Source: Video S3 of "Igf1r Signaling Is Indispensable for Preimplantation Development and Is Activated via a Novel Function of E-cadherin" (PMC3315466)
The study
The authors replace the mouse E-cadherin gene with chimeric cadherins made of E-cadherin and N-cadherin parts, and examine preimplantation development in embryos cultured outside the mother. NcEc has the extracellular domain of N-cadherin and the transmembrane and intracellular part of E-cadherin.

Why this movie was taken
It tests the effect of 1 µM iloprost, a stable synthetic analogue of prostacyclin, on embryos with two NcEc copies (NcEc ki/ki), beside a control littermate with one copy (ki/+). Embryos were isolated at E2.5 and cultured in KSOM medium. Single-panel greyscale transmitted-light view of several embryos; no fluorescent marker. Red text "NcEc ki/ki" (left) and green text "ki/+" (right) are genotype labels, faint in the first frame; they appear to refer to the embryos just below them, but this is not certain. Other embryos are unlabelled. One picture every 15 min for 24 h; no clock or scale bar is visible in the supplied frames. Many file frames are repeats.

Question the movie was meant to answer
How do NcEc ki/ki and ki/+ embryos develop over 24 h in iloprost, and do they differ?

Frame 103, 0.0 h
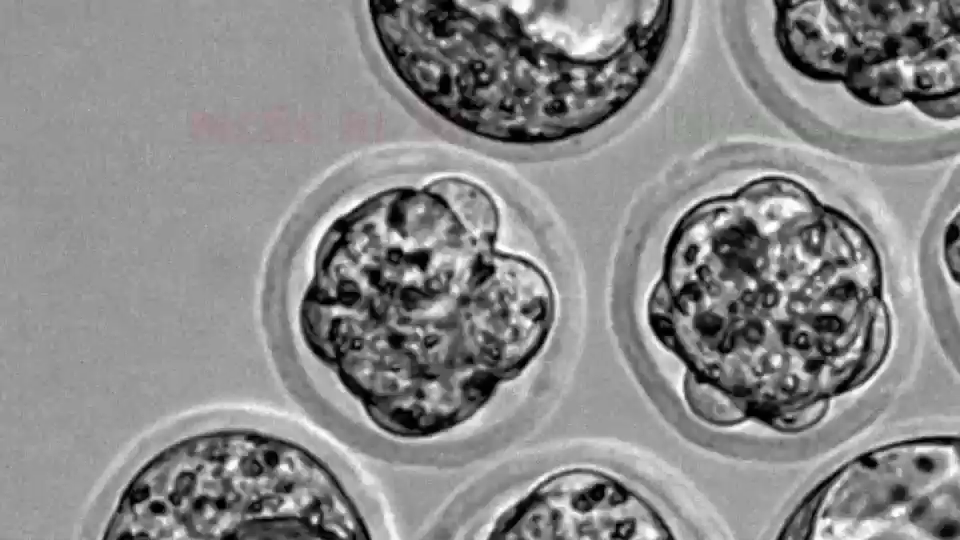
These are mouse preimplantation embryos, each inside its zona pellucida, at the step where loosely joined blastomeres become an epithelium. Normally, E-cadherin binds neighbouring cells through its extracellular domain and connects to catenins and actin inside, so the morula compacts. Its outer cells polarise, seal with tight junctions and become trophectoderm, which pumps sodium inward; water follows and opens the blastocoel. NcEc keeps E-cadherin's intracellular link but binds through N-cadherin's extracellular domain. The ki/ki embryo must rely on this chimera, whereas ki/+ presumably retains one normal allele. Iloprost mimics prostacyclin, which in other work promotes blastocyst development and hatching, probably through the IP receptor or PPARδ. The test is whether that signal lets NcEc cells build a working trophectoderm.

Both embryos beneath the labels are morulae without a clear cavity. Their cells adhere in a cohesive mass with many blurred boundaries, so NcEc evidently supports adhesion, yet rounded cells still bulge from both. The presumed ki/ki embryo is the more lobed, and a pale body at its edge could be a poorly integrated blastomere, a fragment or a polar body. Unlabelled neighbours already hold fluid-filled cavities, so blastocyst formation is under way in this dish, and a later start alone need not mean failure.

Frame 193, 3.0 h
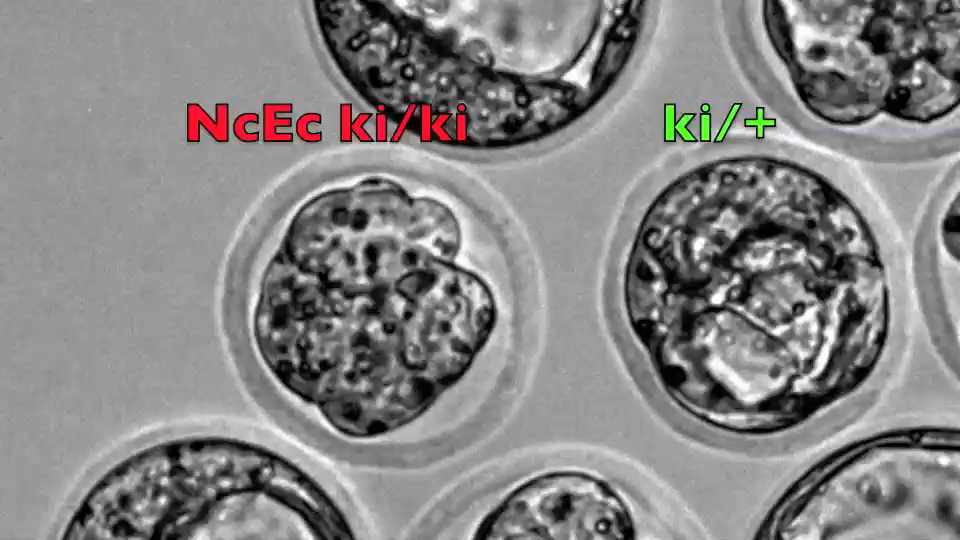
The ki/+ embryo is now becoming a blastocyst: its outer cells have evidently sealed well enough to trap the fluid they draw in. A bright pocket appears inside it between 1.0 and 1.5 h. Over the next 90 min, the clear spaces spread, still crossed by cell borders, which suggests that several small lumens are opening and perhaps merging. The bulging outer cells flatten into a nearly smooth, round contour by 3.0 h, probably through stronger junctions and outward fluid pressure, though optical section alone cannot separate the two.

The ki/ki embryo keeps its cohesive, lobed form with no visible cavity. The pale body at its edge merges into a larger granular lobe by about 2.0 h, making a blastomere likelier than a polar body, but it stands out again from 2.6 h. Beside it, a small clear bleb swells from the surface at 2.6 to 2.7 h and largely flattens by 3.0 h, so the outer cortex is still restless, perhaps because actomyosin tension varies. Adhesion persists without visible fluid accumulation. A leaky or immature trophectoderm could explain this, but so could a simple delay. Iloprost has not produced a cavity here yet.

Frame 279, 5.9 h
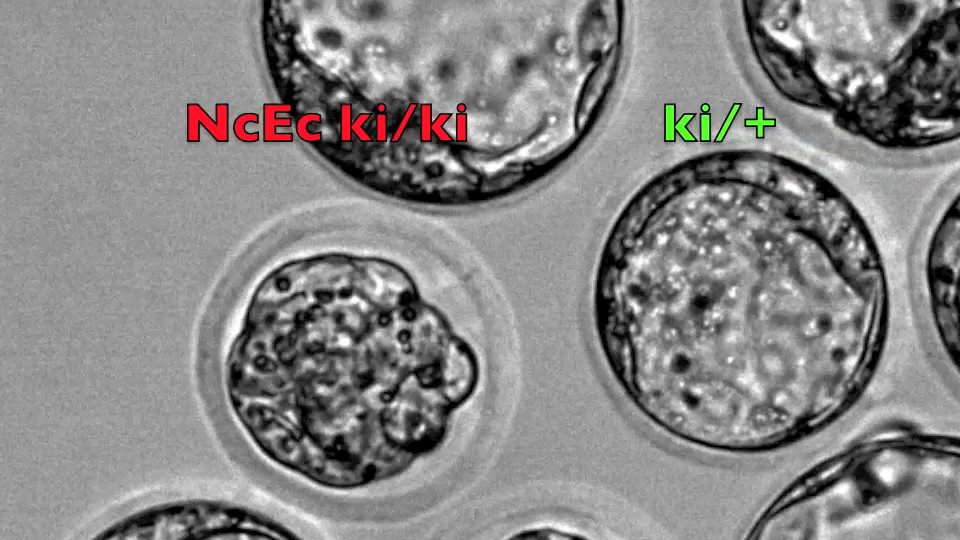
The ki/+ embryo has completed cavitation and is now expanding, so its trophectoderm both pumps fluid and holds it. A second lumen opens by 3.5 h and enlarges. By 4.5 h the lumens have joined into one cavity, supporting the earlier idea of merging. That cavity then stretches the outer cells into a thin rim, widens the embryo by about a tenth and presses it against a thinning zona. A thicker crescent of cells on one side may be the inner cell mass, though this focal plane cannot establish that.

The ki/ki cells keep adhering and remodelling without a persistent cavity. Their outer lobes flatten between 4.0 and 5.4 h, absorbing the pale lobe into the contour, but rounded cells protrude again from one side by 5.9 h. Compaction therefore looks partial or unstable, perhaps from fluctuating cortical tension or cell division. With no net swelling, a missing epithelial seal, poor fluid transport or delay all remain possible; iloprost has not overcome the block so far.

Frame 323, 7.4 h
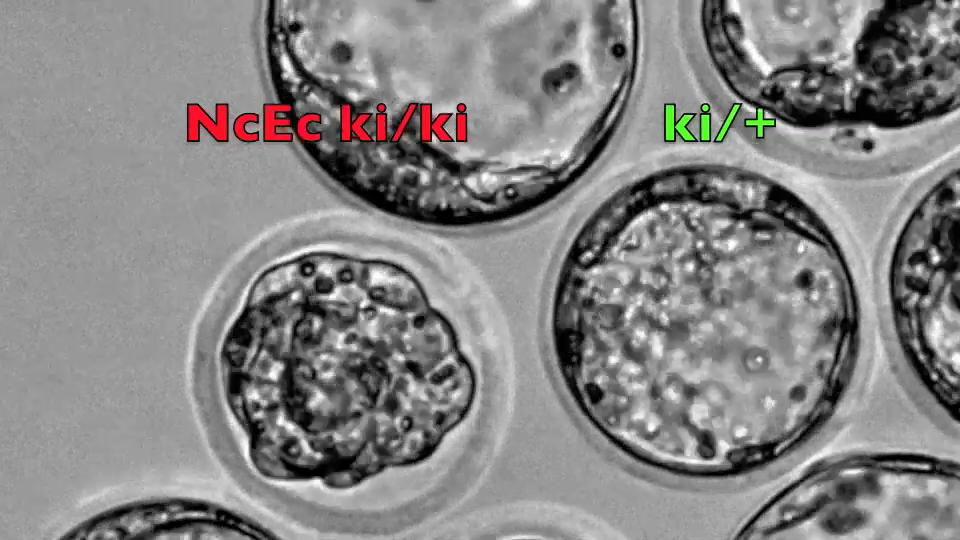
The ki/+ trophectoderm keeps pumping fluid against a seal that holds. The embryo widens by only a few per cent, without collapsing, so expansion is gradual. The thick shoulder of cells bulging into its cavity flattens into a tapering crescent, mostly by 6.4 h. Fluid pressure and spreading cells could both do this, though a slight turn of the embryo could also change the profile. The crescent remains only a candidate inner cell mass.

The ki/ki cells are still remodelling contacts rather than gaining volume. The protruding cells are largely drawn back into a scalloped contour by 6.7 h, after a cleft beside them opens and becomes shallower, but small bulges appear at another edge by 7.2 to 7.4 h. This supports adhesion that repeatedly compacts but does not settle, probably under fluctuating actomyosin tension. A curved boundary now hints at outer cells wrapping an inner group, but shows neither polarity nor a seal. With no cavity or net swelling, delay and failure remain indistinguishable.

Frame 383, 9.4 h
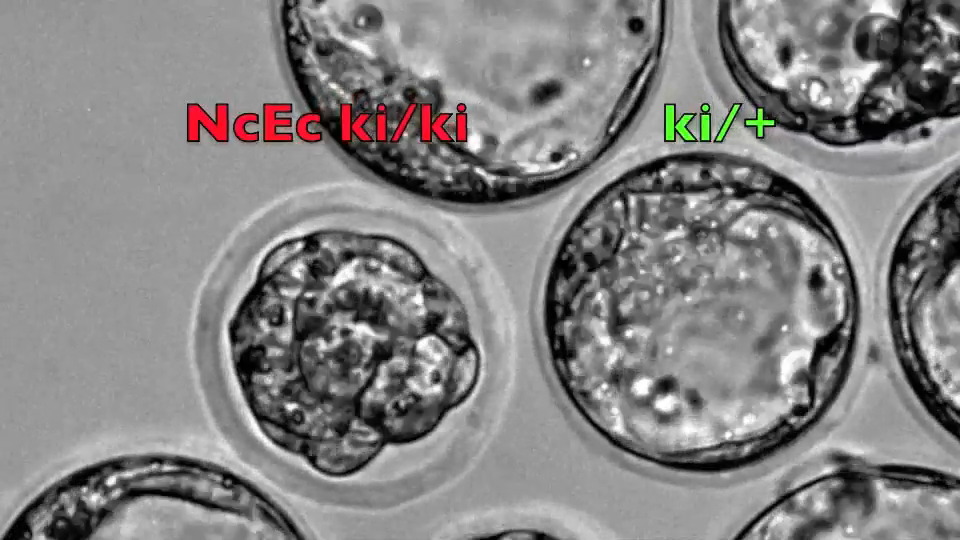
The ki/ki embryo shows its first distinct signs of possible fluid accumulation, but nothing grows into a blastocoel. A clear space appears between cells near one edge at 7.7 to 8.1 h, sharpens by 8.7 h, then is smaller and rounder by 9.4 h. A second, less distinct pale zone appears beneath neighbouring outer cells from about 8.6 h and forms a broken arc under that rim by 9.4 h. These could be small separate lumens, as the ki/+ embryo had at the start, or the edge pocket could be a large vacuole inside one cell; a focus shift could exaggerate either. The embryo has not swollen, and its outer cells still bulge, with a deep boundary now setting off the lobe around the pocket. If these are lumens, some fluid transport works but the seal probably leaks or spans too few cells. Adhesion persists, while delay remains possible.

The ki/+ trophectoderm still holds its cavity, and the embryo is slightly wider. From 8.7 h, part of its rim bulges inward, perhaps because cells contract or round up for division. With the diameter nearly maintained, this is local reshaping rather than collapse.

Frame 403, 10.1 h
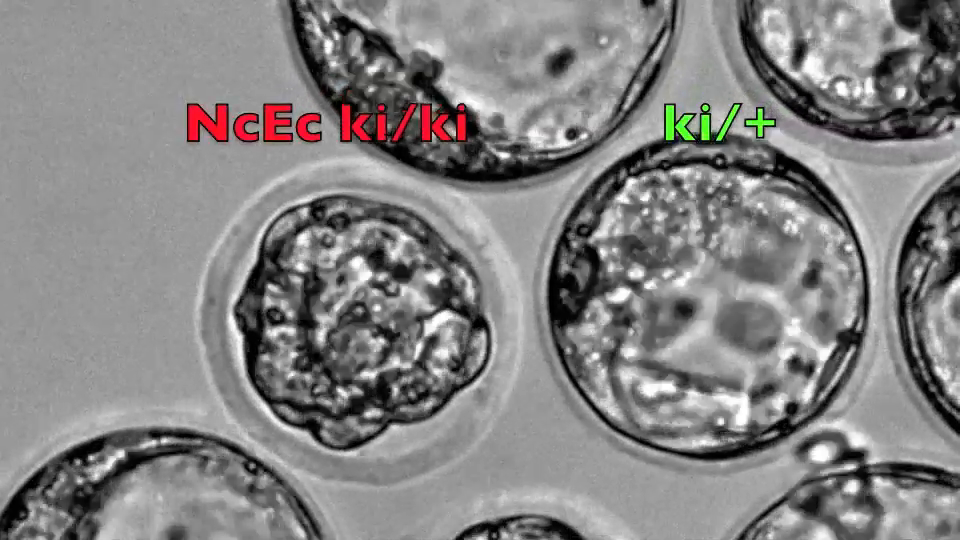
The ki/ki embryo keeps its small fluid-like pocket but still does not build a blastocoel. The pocket is compact and round until 9.6 h, then widens again into an angular clear space between cells at the same edge by 10.1 h. Its persistence makes a pure focus effect less likely, and its shape fits a lumen moulded by neighbouring cells better than a round vacuole. Partial leakage and refilling could explain the size changes, but so could cells shifting around it. The deep cleft around that lobe is no longer distinct, and flattened cells along the opposite edge form a smoother rim, while other cells still bulge. Contacts thus keep remodelling, with at most a few per cent gain in size.

The ki/+ trophectoderm holds its cavity under pressure. Its inward bulge flattens by 9.7 h without loss of diameter, supporting local reshaping. Polygonal areas with pale borders then appear across the cavity, probably flat trophectoderm cells seen face-on, as focus or embryo orientation changes.

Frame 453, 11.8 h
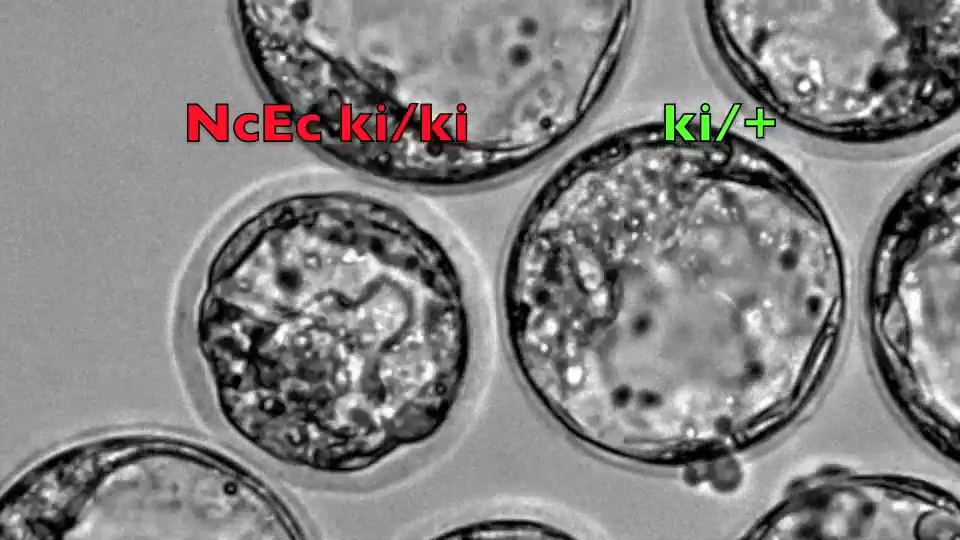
The ki/ki embryo now appears to be starting true cavitation, about 9 h after its ki/+ neighbour. A clear band opens beneath its outer cells by 10.7 h and spreads along the inner side of that rim by 10.9 h. By 11.8 h, it outlines a sinuous border of cells bulging into the space. Meanwhile the outer lobes flatten into a mostly smooth contour and the embryo grows by roughly 12% across, narrowing the gap to the zona. Clearing, flattening and swelling together suggest that enough NcEc cells have sealed to retain pumped fluid. This favours delay over complete failure and weakens the idea of a missing seal, though slight notches remain and the cavity could still leak. Iloprost may have helped, but this dish alone cannot show that.

The ki/+ blastocyst widens by about 6%, so its trophectoderm still holds pressure. A small body appears on the outside of its zona at 10.8 h and becomes a cluster of round bodies by 11.8 h, perhaps trophectoderm blebs pushed through the zona, although attached fragments would look similar. Its thick granular cell cluster persists beside the cavity, keeping it a plausible inner cell mass.

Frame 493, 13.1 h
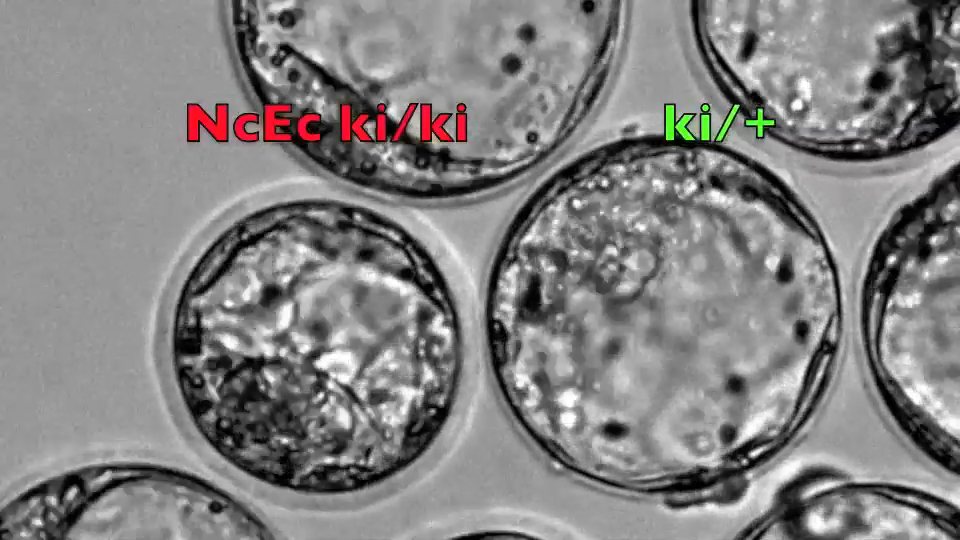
The ki/ki embryo is now becoming a blastocyst: its NcEc outer cells hold enough fluid to round the whole embryo up. The last notches in its contour flatten between 12.0 and 12.4 h and do not return, unlike the earlier, reversible bouts of flattening. It then widens more gradually, by about 5% over the interval, and closes further on its zona. Smoothing before most of the swelling suggests that firmer junctions and rising fluid pressure reinforce each other, with no collapse to indicate a major leak. The sinuous border inside gives way to clearer spaces crossed by thin, straighter boundaries, probably stretched cells or partitions between lumens that have not fully merged. A dense granular cluster gathers on one side from 12.2 h, making it a candidate inner cell mass, though only markers could show its fate.

The ki/+ blastocyst also expands by about 5%. Its granular cluster changes its border repeatedly and looks less distinct by 13.1 h, through spreading or a change of orientation or focus.

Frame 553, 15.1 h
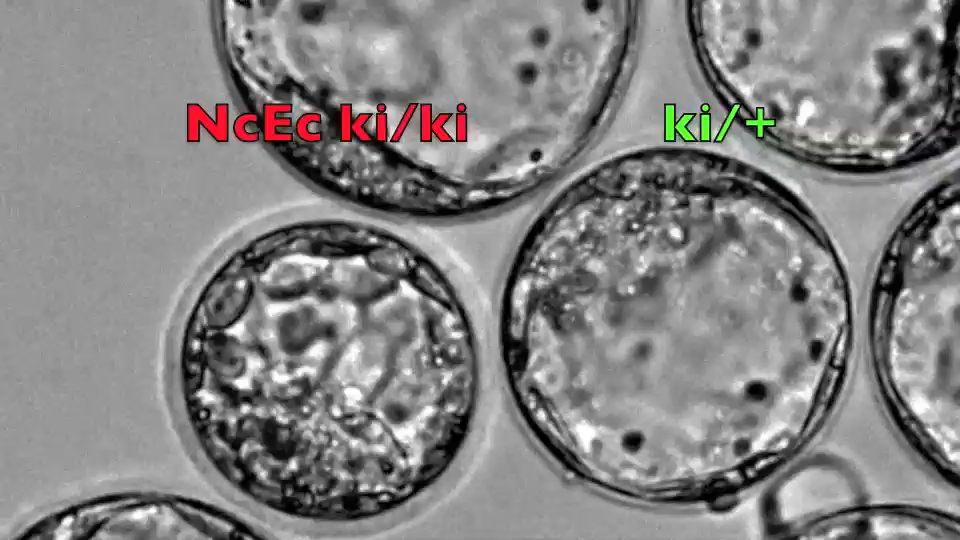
The ki/ki embryo has become a blastocyst with one dominant cavity, and its NcEc trophectoderm now goes through a small loss and recovery of volume. The embryo widens by about 6% until 14.3 h, as fluid clears above a granular cell mass with a smooth, sharply curved border, which strengthens that mass as a candidate inner cell mass. By 14.5 h it has abruptly lost that gain and its rim is uneven. It regains about half by 15.1 h. Rounded cells or blebs bulge from the rim into the cavity, some before the shrinkage, so lost pressure cannot explain them all; rounding for division is possible.

The ki/+ trophectoderm probably herniates through its zona and bursts. From 13.9 h, clear fluid-filled vesicles swell on two opposite sides of the zona. Both are large at 14.5 h and reduced to remnants by 14.7 h, as the embryo narrows by about 7% in all, mostly in that step. This timing fits blebs open to the cavity better than loose fragments. The embryo then begins to recover, while an unlabelled neighbour keeps expanding. The ki/ki zona shows no such vesicle, so a junctional leak or contraction is likelier there. Volume loss therefore does not mark an NcEc defect by itself, and both epithelia evidently reseal.

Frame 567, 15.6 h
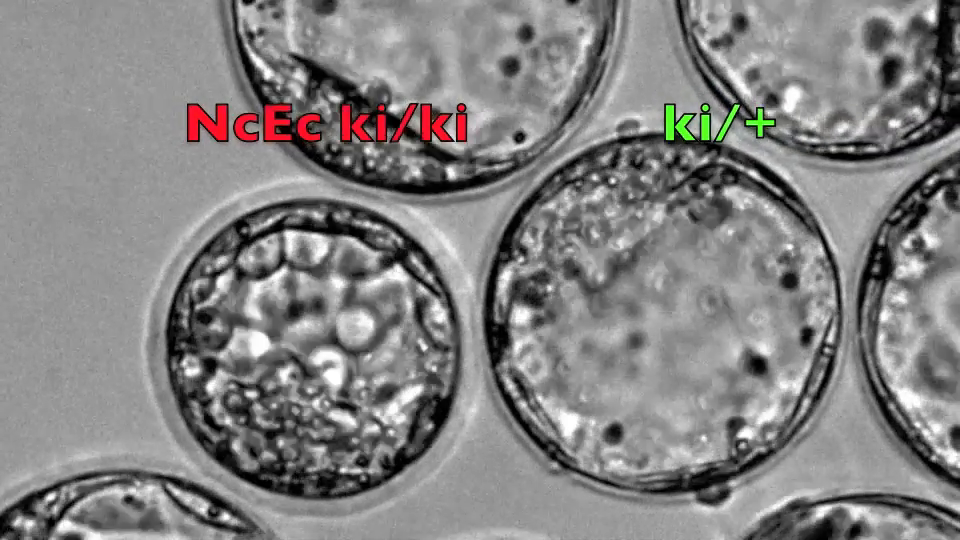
The ki/ki trophectoderm now holds its volume while its cells reshape around the cavity. The embryo keeps its diameter and smooth contour, so the seal holds but regains little further volume. Cells lining the rim opposite the granular mass round up into a row. One broad, clear profile there appears as two compartments by 15.5 h, perhaps from cell division, though overlapping cells shifting apart would look similar. A clear oval space between thin cell borders also rounds into a sphere, with other spheres beside the granular mass by 15.6 h. These could be blebs, fluid-filled vacuoles or pinched-off lumens. The mass loses its sharp curved border, so that earlier cue was weak evidence for an inner cell mass.

The ki/+ blastocyst regains about 2% in width, and its granular cluster shows a clearer edge. A large unlabelled blastocyst above them shrinks abruptly at 15.3 h, again showing that volume loss is not particular to the ki/ki embryo.

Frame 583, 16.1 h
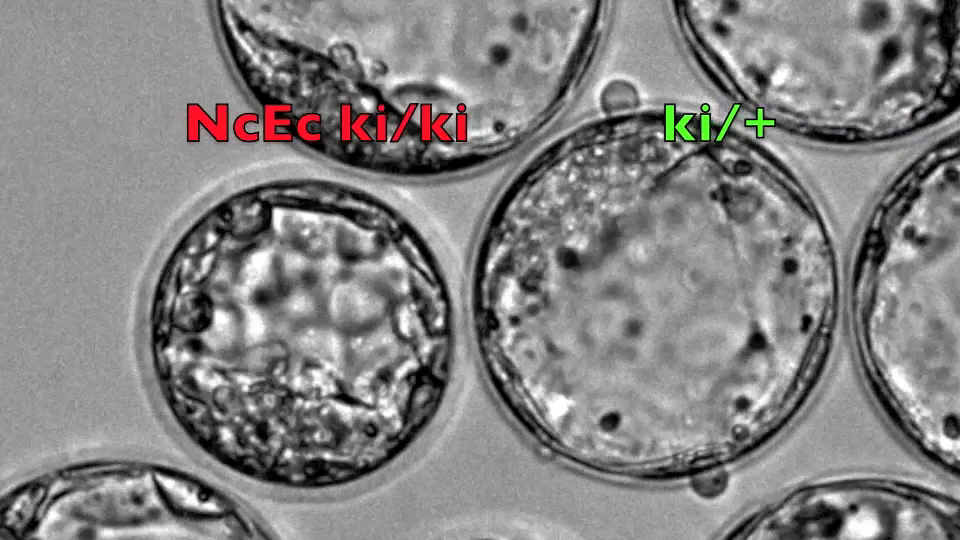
The ki/ki trophectoderm resumes net expansion, gaining about 3% in diameter, so its NcEc cells pump fluid faster than they lose it. The row of rounded cells opposite the granular mass gives way to a thinner, straighter rim by 15.8 h, as expected when cavity pressure stretches cells flat. The paired compartments do not persist as two cells there, which weakens the earlier suggestion of division. The clear sphere widens by 15.8 h, then loses its sharp edge by 16.1 h, while spaces beside the granular mass open into the cavity. Small lumens may be joining it, although focus also shifts. Compact, dark rounded cells remain at the rim, perhaps dividing or poorly integrated.

The ki/+ blastocyst widens by about 2%. Small bodies on opposite sides of its zona become larger and rounder, mostly after 15.9 h, close to where the two vesicles disappeared at 14.7 h. Regrowth at about the same places as the embryo expands favours trophectoderm blebs squeezed through lasting gaps in the zona, though fragments left by the earlier vesicles could look similar. This is not yet hatching.

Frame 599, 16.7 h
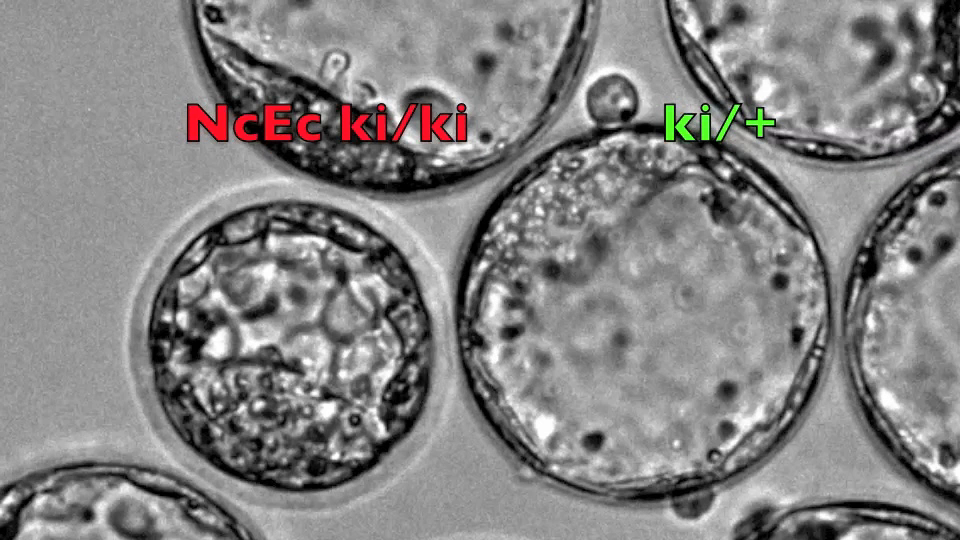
The ki/ki blastocyst abruptly loses fluid again, then holds the smaller volume. Its diameter drops by about 6% between 16.1 and 16.3 h, erasing the recent gain and reopening a gap beneath the zona, with little further change by 16.7 h. As the embryo shrinks, the stretched rim thickens into plump trophectoderm cells, and a mosaic of rounded cell outlines sharpens across the cavity, as expected when wall tension falls. A brief junctional leak or a contraction squeezing fluid out could start this; the prompt stop suggests the NcEc cells reseal, although pumping has not yet restored volume. The dark rounded cell near the rim opposite the granular mass becomes clearer and flatter by 16.7 h, making permanent exclusion less likely.

The ki/+ blastocyst widens by about 3%, so its trophectoderm keeps gaining fluid. One body on its zona swells steadily and stays attached, which favours a trophectoderm bleb, but the opposite one flattens, so rising pressure alone does not explain both.

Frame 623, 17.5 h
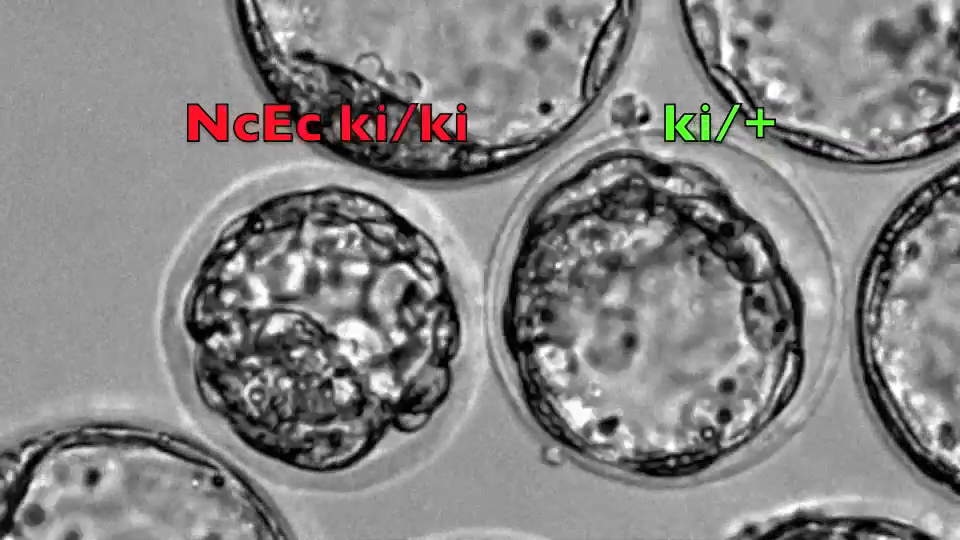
The ki/+ blastocyst collapses suddenly, probably because its trophectoderm ruptures where it had herniated through the zona, a larger version of its loss at 14.7 h. The larger body on its zona elongates and fills with clear fluid from 16.9 h, becoming a big thin-walled vesicle by 17.3 h. By 17.5 h only a small remnant is left and the embryo is about 20% narrower. This strongly supports a trophectoderm bleb, likely open to the blastocoel, over an attached fragment. The trophectoderm thickens and buckles as tension falls, while the slightly smaller zona recoils. A cavity remains, so resealing is possible.

The ki/ki trophectoderm loses its smooth contour more gradually. A notch appears by 16.9 h, then rounded cells bulge outward by 17.2 h and separate into deeper lobes by 17.5 h, as the diameter falls by about 5% over some 40 min. Low pressure and cell contraction probably both contribute. The granular mass regains a sharp, domed border. The earlier smoothing was therefore reversible after all, and the resealing inferred at 16.7 h looks less secure.

